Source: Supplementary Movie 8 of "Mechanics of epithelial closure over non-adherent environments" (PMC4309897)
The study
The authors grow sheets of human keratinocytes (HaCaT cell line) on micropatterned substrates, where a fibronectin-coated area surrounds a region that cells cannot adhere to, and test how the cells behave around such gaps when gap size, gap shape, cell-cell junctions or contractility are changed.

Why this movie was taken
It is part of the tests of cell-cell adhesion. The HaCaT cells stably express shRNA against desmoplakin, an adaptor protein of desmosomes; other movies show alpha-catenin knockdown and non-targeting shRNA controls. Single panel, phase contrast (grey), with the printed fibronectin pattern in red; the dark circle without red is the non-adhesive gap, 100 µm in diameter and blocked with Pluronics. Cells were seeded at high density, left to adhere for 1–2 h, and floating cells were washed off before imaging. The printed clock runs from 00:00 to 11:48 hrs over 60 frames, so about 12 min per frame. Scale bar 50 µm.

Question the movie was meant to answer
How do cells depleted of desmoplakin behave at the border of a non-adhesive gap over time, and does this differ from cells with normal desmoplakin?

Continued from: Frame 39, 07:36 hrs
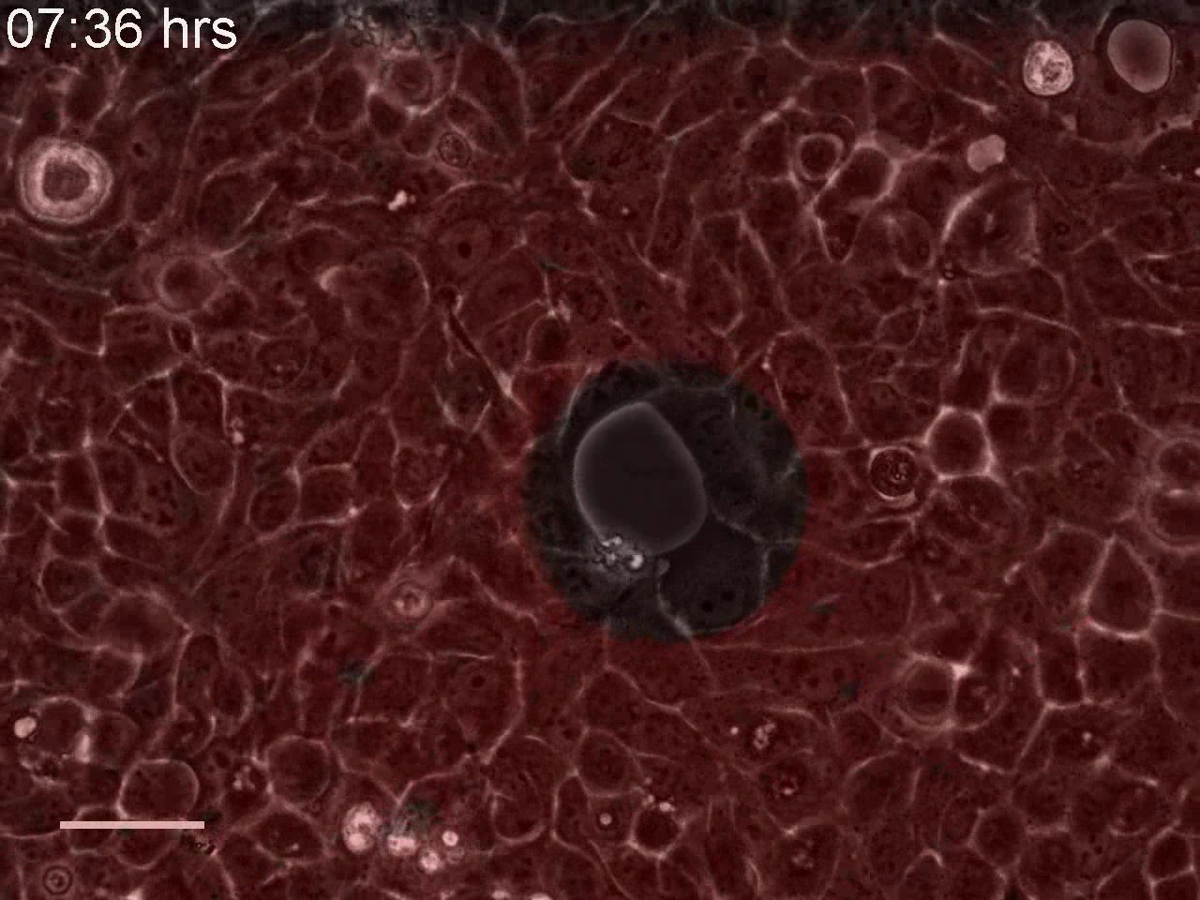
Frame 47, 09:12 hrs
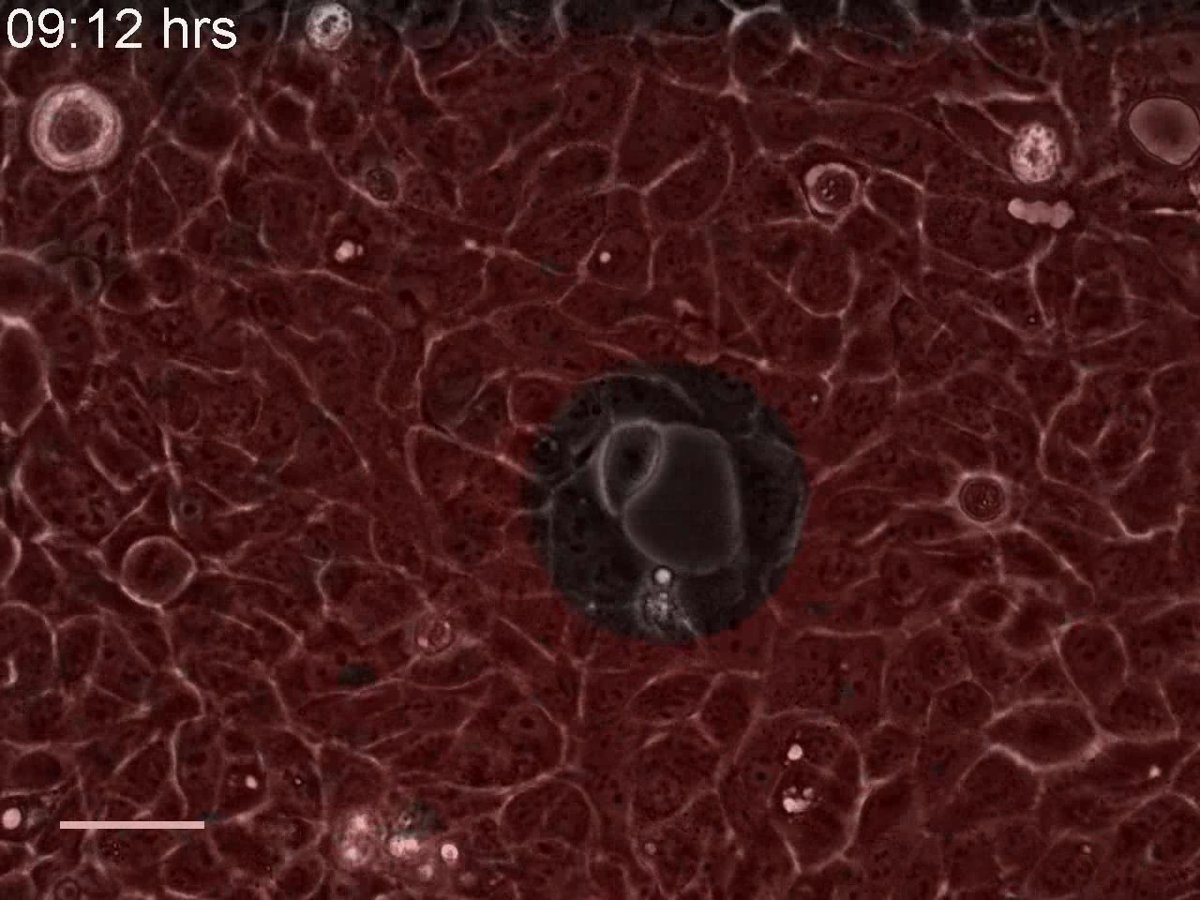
The desmoplakin-depleted bridge closes quickly, stalls while its opening drifts toward the right, then springs partly open. The opening shrinks to about 29 by 36 µm by 08:12, less than half its area at 07:36. Until 09:00 its size hardly changes, because the left margin advances about as far as the right one gives way, roughly 10 µm. In the last 12 min the area doubles, to roughly 40 by 51 µm, as the right and lower margins recoil some 12–15 µm. So sudden a jump suggests release of stored rim tension in a linked, contractile sheet.

From 08:36 a cell at the upper-left part of the free edge pulls in its outline, becoming a compact, bright-rimmed oval by 09:12. Its centre is granular and darker than the open gap, so it is probably a contracting or rounding suspended cell rather than a second hole. It may have pulled on the rim or changed the load its neighbours carried. No rupture is visible and the edge stays continuous, so a contact letting go and a cell relaxing or shifting cannot be told apart. Residual junctions thus carry the bridge while it loses ground abruptly, and nothing here ties that to desmoplakin loss.

Just below the gap, a cell rounded and divided by 08:24; the lower margin began to give way slowly about then, which may be coincidence.

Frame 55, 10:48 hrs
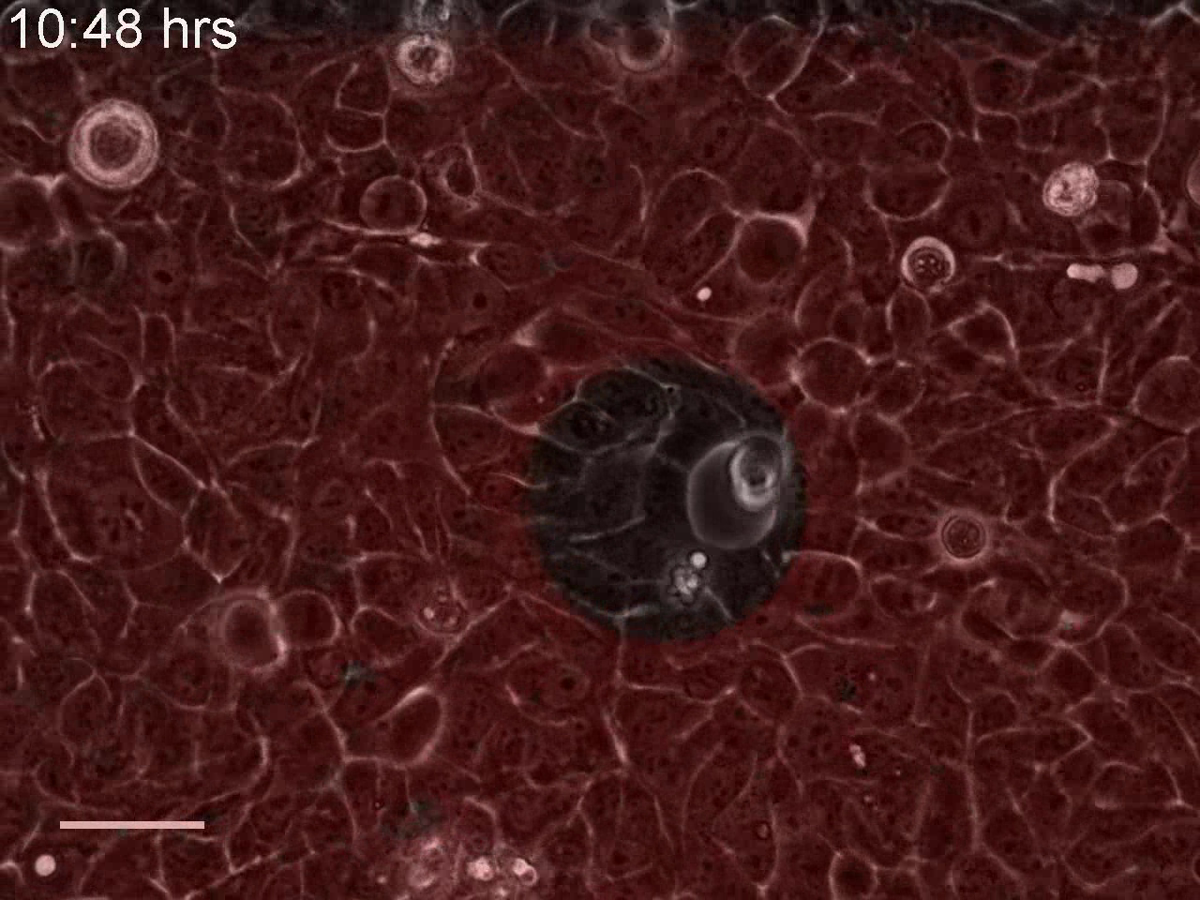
The desmoplakin-depleted bridge keeps closing from the left while two of its suspended cells change shape. The compact oval cell at the left margin shrinks to about 9 µm across by 09:36 and is lost from view by 09:48, leaving cell borders that meet where it was. Its neighbours have probably closed over or around it; whether it was extruded, internalised or respread is not visible.

At the right, a cell between the opening and the fibronectin edge draws in its long outline: a bright band marks its outer side from 09:24 and widens by 10:12, it is oval by 10:24, and by 10:36 it is a refractile sphere at the opening's upper right. This speed and shape fit mitotic rounding better than a torn strip recoiling. As it rounds it gives up part of its border, so the opening briefly extends to the fibronectin edge beside it. The sphere stays attached, and the rest of the rim holds.

Meanwhile the left overhang has grown to about 55 µm, with clear cell borders across it, and the opening, partly filled by the sphere, is roughly 33 by 39 µm, off-centre against the right rim. Remaining junctions thus support a broad span on one side while a rounding cell locally exposes the other.

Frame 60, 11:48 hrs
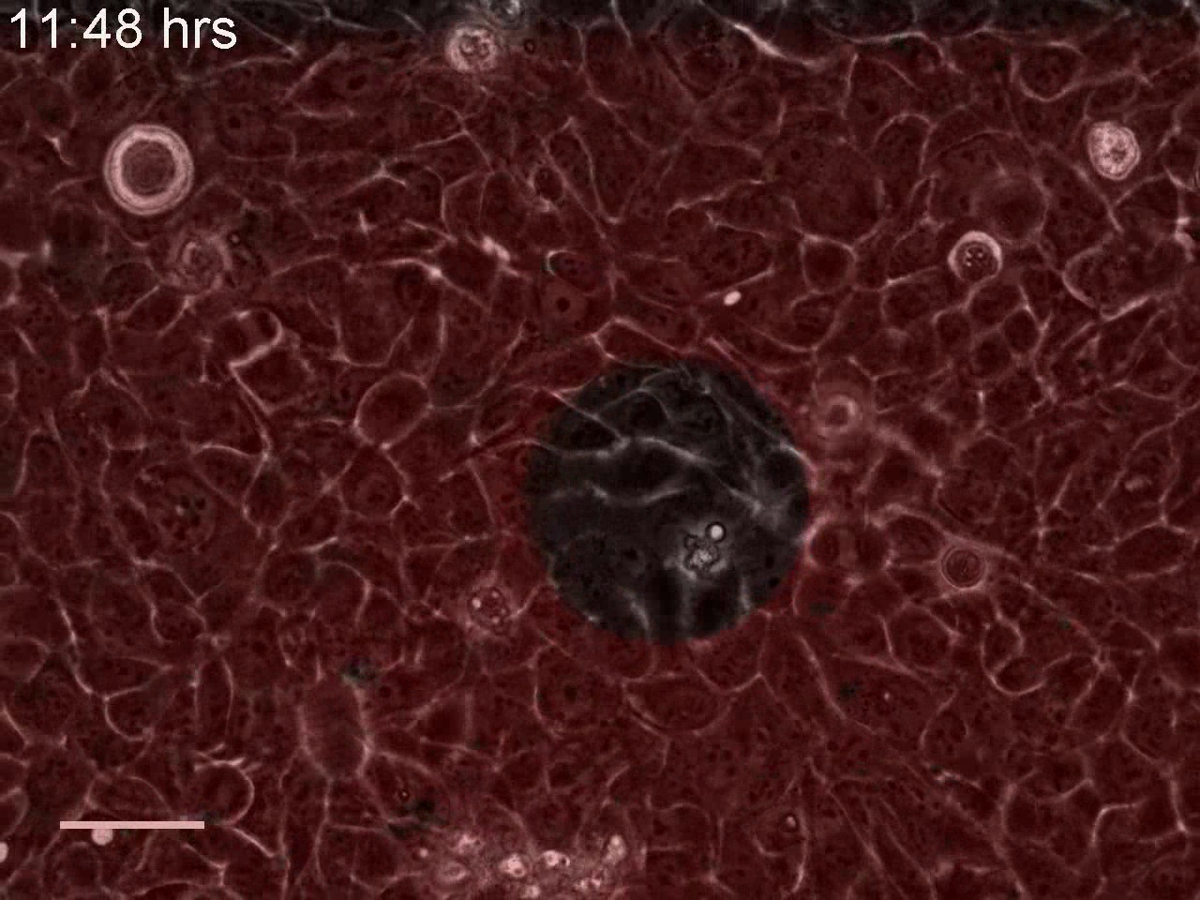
The desmoplakin-depleted sheet finally seals the gap, closing its last opening in about 36 min. Most of the advance comes from the left; the opening shrinks to a slit against the right side by 11:12, is reduced to at most a bright speck by 11:24, and is closed from 11:36 to 11:48. The refractile sphere at the right margin becomes two-lobed at 11:00 and a border divides it at 11:12, so it was a dividing cell; its two daughters then flatten into the closing sheet and help plug the last space.

A second division follows over the blocked surface itself. At the lower rim a suspended cell draws in from 11:12, is round by 11:36 with two dark parallel bars inside, probably separating chromosomes, and shows two dark bodies at 11:48. The cover does not reopen, so its contacts now withstand a cell rounding within it.

Cell borders cross the whole disc, many converging toward the closure site, so the cover is multicellular and has no patterned matrix beneath it. Rim contraction probably drew it shut, with crowding from continued divisions possibly helping; a cell left of the gap split at 11:00. Remaining junctions, probably adherens junctions, can therefore complete bridging after repeated setbacks.

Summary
Keratinocytes grip fibronectin through integrins but find no footing on the blocked disc, so the sheet covers it as a suspension carried by cell-cell contacts. Rim tension, probably from actomyosin, likely draws it inward; neither actin nor junction proteins are visible here. At 00:00 border cells stopped at the fibronectin edge. An overhang was hinted at by 01:00, clear by 01:48, and peaked near 40 µm deep at the lower left at 03:00. From 03:12 to 05:00 that side slipped back almost 30 µm while the upper right advanced, giving little net closure; a probable small hole opened within the retreating overhang at 03:24 and resealed by 04:48. The opening was about 60 µm across at 06:00, then shrank faster from about 07:00 to 08:12. It drifted to the right without closing, then doubled in area between 09:00 and 09:12 as the right and lower margins recoiled. A suspended cell at the left margin contracted from 08:36 and was lost from view by 09:48. A cell at the right rounded up (10:12–10:36), divided by 11:00–11:12 and respread as the left overhang arrived. The gap was all but sealed at 11:24 and stayed closed to 11:48, while another suspended cell divided. Divisions continued in the surrounding sheet throughout.

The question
Desmoplakin-depleted cells first respect the border, then build a multicellular suspended sheet and fully cover a 100 µm gap in about 11.5 h. Frames at 00:00, 03:12, 06:00 and 11:48 show this clearly. Progress is uneven, with side-to-side retreat (03:12–05:00), a probable small hole and a sudden partial reopening (09:12). The companion control with non-targeting shRNA also closes its gap, at about 14 h, and its opening also roughly doubles in area for a time (11:36–12:24). Reopening is therefore not special to desmoplakin loss, and in this pair depletion did not delay closure. In the alpha-catenin knockdown movie, thin strands and clusters of cells cross the gap without a lasting sheet up to 40 h. Together these movies suggest that adherens junctions coupled to actin are essential and desmoplakin is largely dispensable for closing this gap. The limits are one gap per condition, differing starting densities and no measure of knockdown here; remaining desmoplakin might contribute.

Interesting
First, one overhang retreated as the opposite one grew (03:12–05:00). Rim segments may pull against each other through a linked ring. I am confident of the motion, less of the cause. Laser-cutting one segment and measuring recoil opposite, with live myosin imaging, would test it.

Second, the suspended sheet probably opened a small hole and resealed it within about 80 min (03:24–04:48), and later lost ground in a single 12 min step (09:12). Mouse keratinocytes lacking desmoplakin show more junctional contractility (PMC4090201), so these cells might pull harder on weaker contacts; the control's own reopening argues against a simple effect. Labelled membranes, E-cadherin and keratin would separate contact failure from cell thinning, and the frequency of such events should be compared across many control and depleted gaps.

Third, cells round up and divide at the rim and within the suspended cover (10:12–11:48), although they have no matrix to hold. Rounding locally exposed the opening once, yet the daughters then helped plug it, and the last division left the cover intact. Division may supply cells or relax tension, but it is not required: gaps in control HaCaT sheets also close with thymidine blocking the cell cycle, in a companion movie. Repeating that block in desmoplakin-depleted cells, with labelled chromatin, would show whether division matters more when contacts are weak.

